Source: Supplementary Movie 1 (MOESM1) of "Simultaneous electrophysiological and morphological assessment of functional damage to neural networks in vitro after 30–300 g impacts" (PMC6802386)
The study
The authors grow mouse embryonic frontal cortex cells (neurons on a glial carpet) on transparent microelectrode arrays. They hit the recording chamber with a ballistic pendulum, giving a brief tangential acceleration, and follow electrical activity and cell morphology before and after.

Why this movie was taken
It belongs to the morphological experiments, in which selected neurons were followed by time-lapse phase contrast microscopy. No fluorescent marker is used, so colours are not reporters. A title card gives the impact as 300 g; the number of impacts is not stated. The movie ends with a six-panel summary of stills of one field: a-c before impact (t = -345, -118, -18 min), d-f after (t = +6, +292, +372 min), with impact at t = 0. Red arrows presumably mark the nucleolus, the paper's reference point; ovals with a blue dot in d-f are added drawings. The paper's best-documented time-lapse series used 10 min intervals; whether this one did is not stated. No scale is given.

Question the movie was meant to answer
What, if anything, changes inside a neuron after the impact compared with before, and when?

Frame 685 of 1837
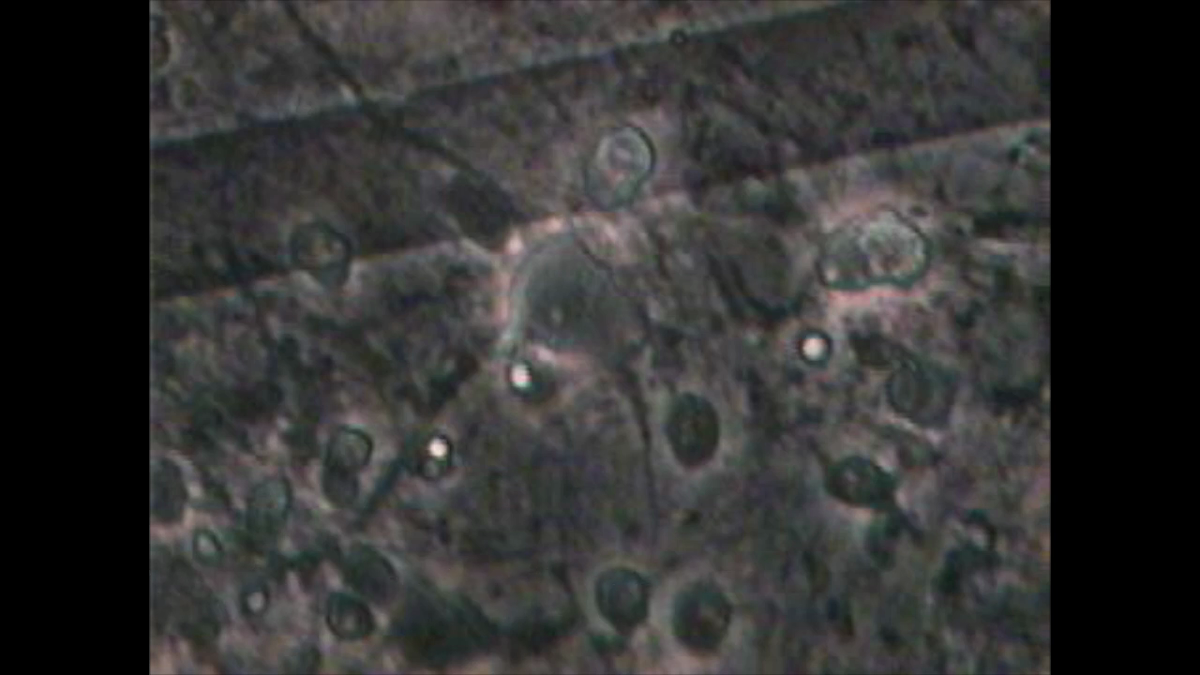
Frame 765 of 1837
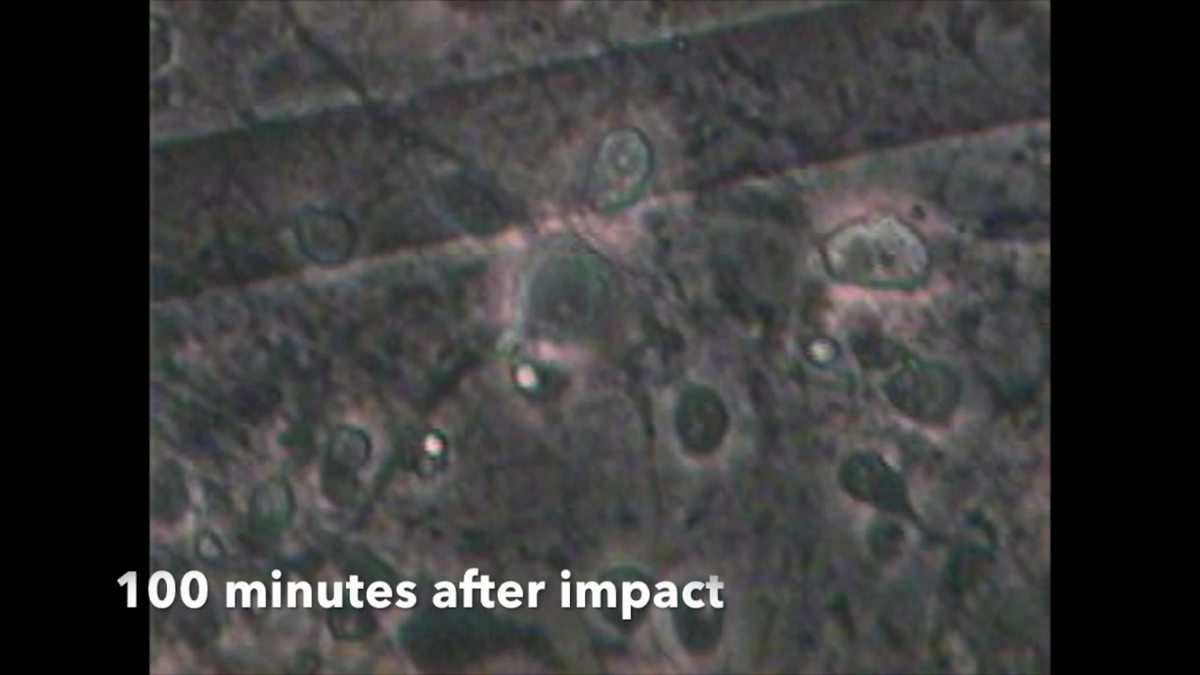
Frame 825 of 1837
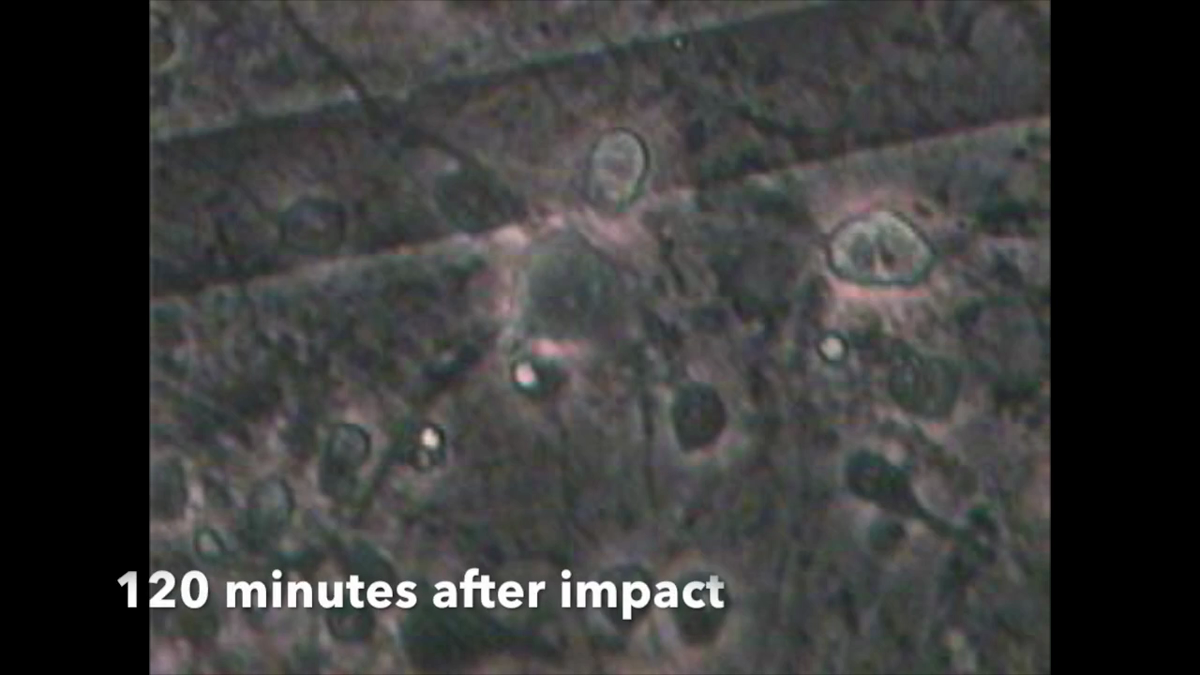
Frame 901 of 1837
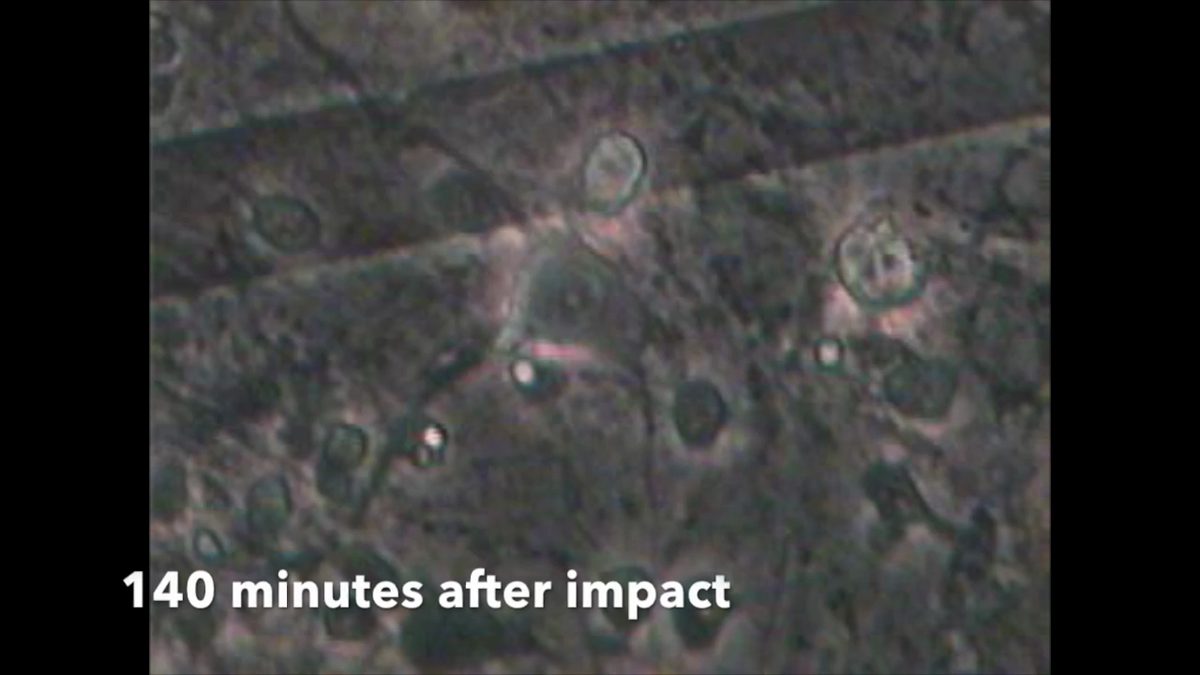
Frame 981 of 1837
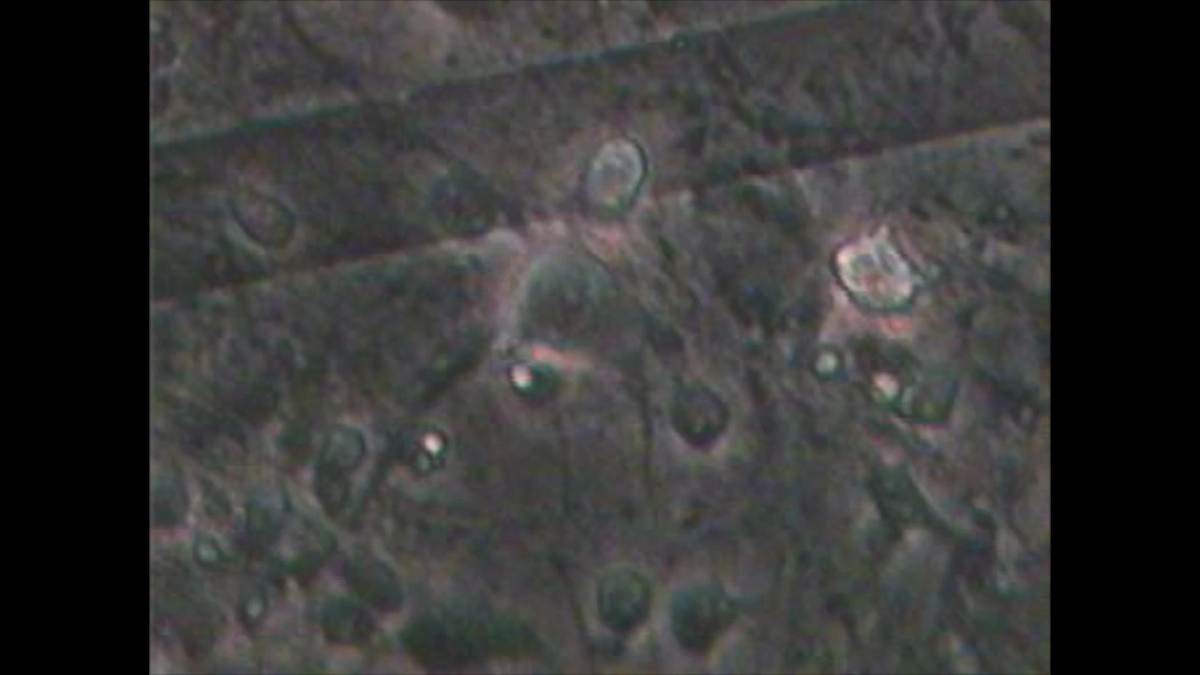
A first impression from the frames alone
After about an hour without readable movement, the nucleolus crosses the nucleus near its middle instead of circling at a fixed radius. Seen: the nucleolus stays in the half away from the band through the stills captioned 60 minutes, shifts by 100-120, lies near the middle at 140, is past it at 160 and is on the band-facing side by 220, while the soma keeps its place. Known: LINC-coupled motors can rotate neuronal nuclei, and elastic recoil would be over far sooner. Inference: a flat spin about the nuclear centre predicts a constant radius, so passing near the middle suggests a tumble about a tilted axis, an off-centre pivot, or a nucleolus moving through the nucleoplasm. The last would be a different phenomenon from the title's nuclear rotation.

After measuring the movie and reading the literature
After impact, a nucleolus arcs off-centre, after delay
In one neuron, the bright spot inside the nucleus stays nearly still for about an hour after the blow and then moves over some two hours along a curved path to the opposite side, a slow and irregular nuclear movement that the authors already plotted for this same cell.

What cannot be shown comes first. This is one cell in one movie, without a sham, and no second landmark in the nucleus could be seen to turn. Neither the impact as cause nor any mechanism is tested here.

The movie shows a mouse cortical neuron in phase contrast. The first reader saw the nucleolus rest for about an hour, then cross the nucleus near its middle, and concluded that it does not circle at a fixed radius.

The rest and the crossing to the other side are there. A bright spot was followed in 13 of 13 stills from 6 to 240 minutes. It stays within about 3.5 pixels up to 60 minutes, is displaced by 120 and reaches the band-facing side by 200-220. The baseline is thin: 2 pixels of movement in the last 100 minutes before impact, but about 10 between the first and last pre-impact stills, which match poorly.

The geometry was probably misread. The 13 points fit a circle to 1.5 pixels and a line only to 7.0, also after local registration. The centre is fitted to the same points, so this means a nearly constant radius about its own centre. Points up to 180 minutes predict the last three within 3 pixels; points up to 160 do not, and up to 140 a line does equally well. The arc therefore depends on the late spots being the nucleolus. They are fainter and lie near or beyond the dark rim, though no equal rival lies nearby. Whether the path passes 'near the middle' depends on the outline, and two outlines disagree by about 12 pixels.

Rotation on a tilted axis or about a displaced pivot fits; flat rotation about the measured centres does not. These models describe the track and do not prove that the nucleus turns. Masked texture stayed at zero degrees from 160 to 200 minutes, against rotation, in blurred stills where fixed halo may dominate. A nucleolus moving through a still nucleus is unlikely but not excluded.

The source paper covers this. Fig. 6A plots this cell's angle and nucleolar radius, and 3 of 3 cells in Fig. 6 show varying radius. The text describes precession and rotation around many axes and assumes a fixed nucleolus. The plotted radius differs from mine at 80-100 and 220 minutes. One detail remains: the caption gives onset within 30 minutes, while this cell's plotted angle stays at zero until about 100. The nearest other paper opened reports fewer nuclear rotations in Nesprin-2 mutant migrating neurons, without impact. The finding is the authors' own result.

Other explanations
1. Flat spin about the true centre, outline misplaced by halo and focus. For: outlines disagree by about 12 px; focus falls at 160 min. Against: fitted pivot 11-18 px from measured centres. About 15%.
2. Nucleolus moving on a curve through a nucleus that does not turn. For: masked texture stays at 0 deg in 2 intervals, 160-200 min. Against: no positive sign that the outline is fixed; the authors say internal features rotate with the nucleolus and cite its stability in the matrix, without a plotted second landmark. About 8%.
3. Late spot is another granule or halo edge. For: lower contrast, on or beyond the dark rim, arc shape depends on these points. Against: continuous steps of about 6-10 px, no equal rival within 30 px in 13 of 13 stills. About 12%.
4. Field drift. Against: arc survives local registration.
5. Not an impact response (separate from geometry). For: about 10 px displacement between the first and later pre-impact stills (poor match). Against: 2 px over the last 100 min before impact; the paper reports stable nuclei beforehand and four reference experiments. Cannot be tested here.

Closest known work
PMC6802386 (source, opened) is nearest: same cell, delay, angle and radius. Left as new: only the fitted off-centre arc in 1 cell and the note that the ER48 graph starts later than the caption says. PMC11310688 (opened): Nesprin-2 mutant cerebellar granule cells show decreased nuclear rotation; differs in migrating cells and no impact. PMC3972233 (opened at 'rotat'): oscillating glioma nuclei that do not rotate; cites dynein-driven rotation in fibroblasts. PMC2819424 (not available): title only. PMC1079867 (search opening only): eccentric nuclei after axotomy. Ten searches found no other report of impact-induced nuclear rotation; the search is limited to open titles and abstracts.

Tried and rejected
Straight chord: rejected if the late spots are the nucleolus (7.0 against 1.5 px); not decidable up to 140 min. Predicting the arc from points up to 160 min: failed. Flat rotation about measured centres: rms 8.7-12 px, outlines unreliable. Drift: arc unchanged. Second landmark by texture correlation: inconclusive. Matching summary panels to stills: correlations of 0.26-0.51 for the best match, too low. Global registration of pre-impact stills ran to its limit; one script returned nothing; redone with a wider search, good for -118 but poor for '-300'.

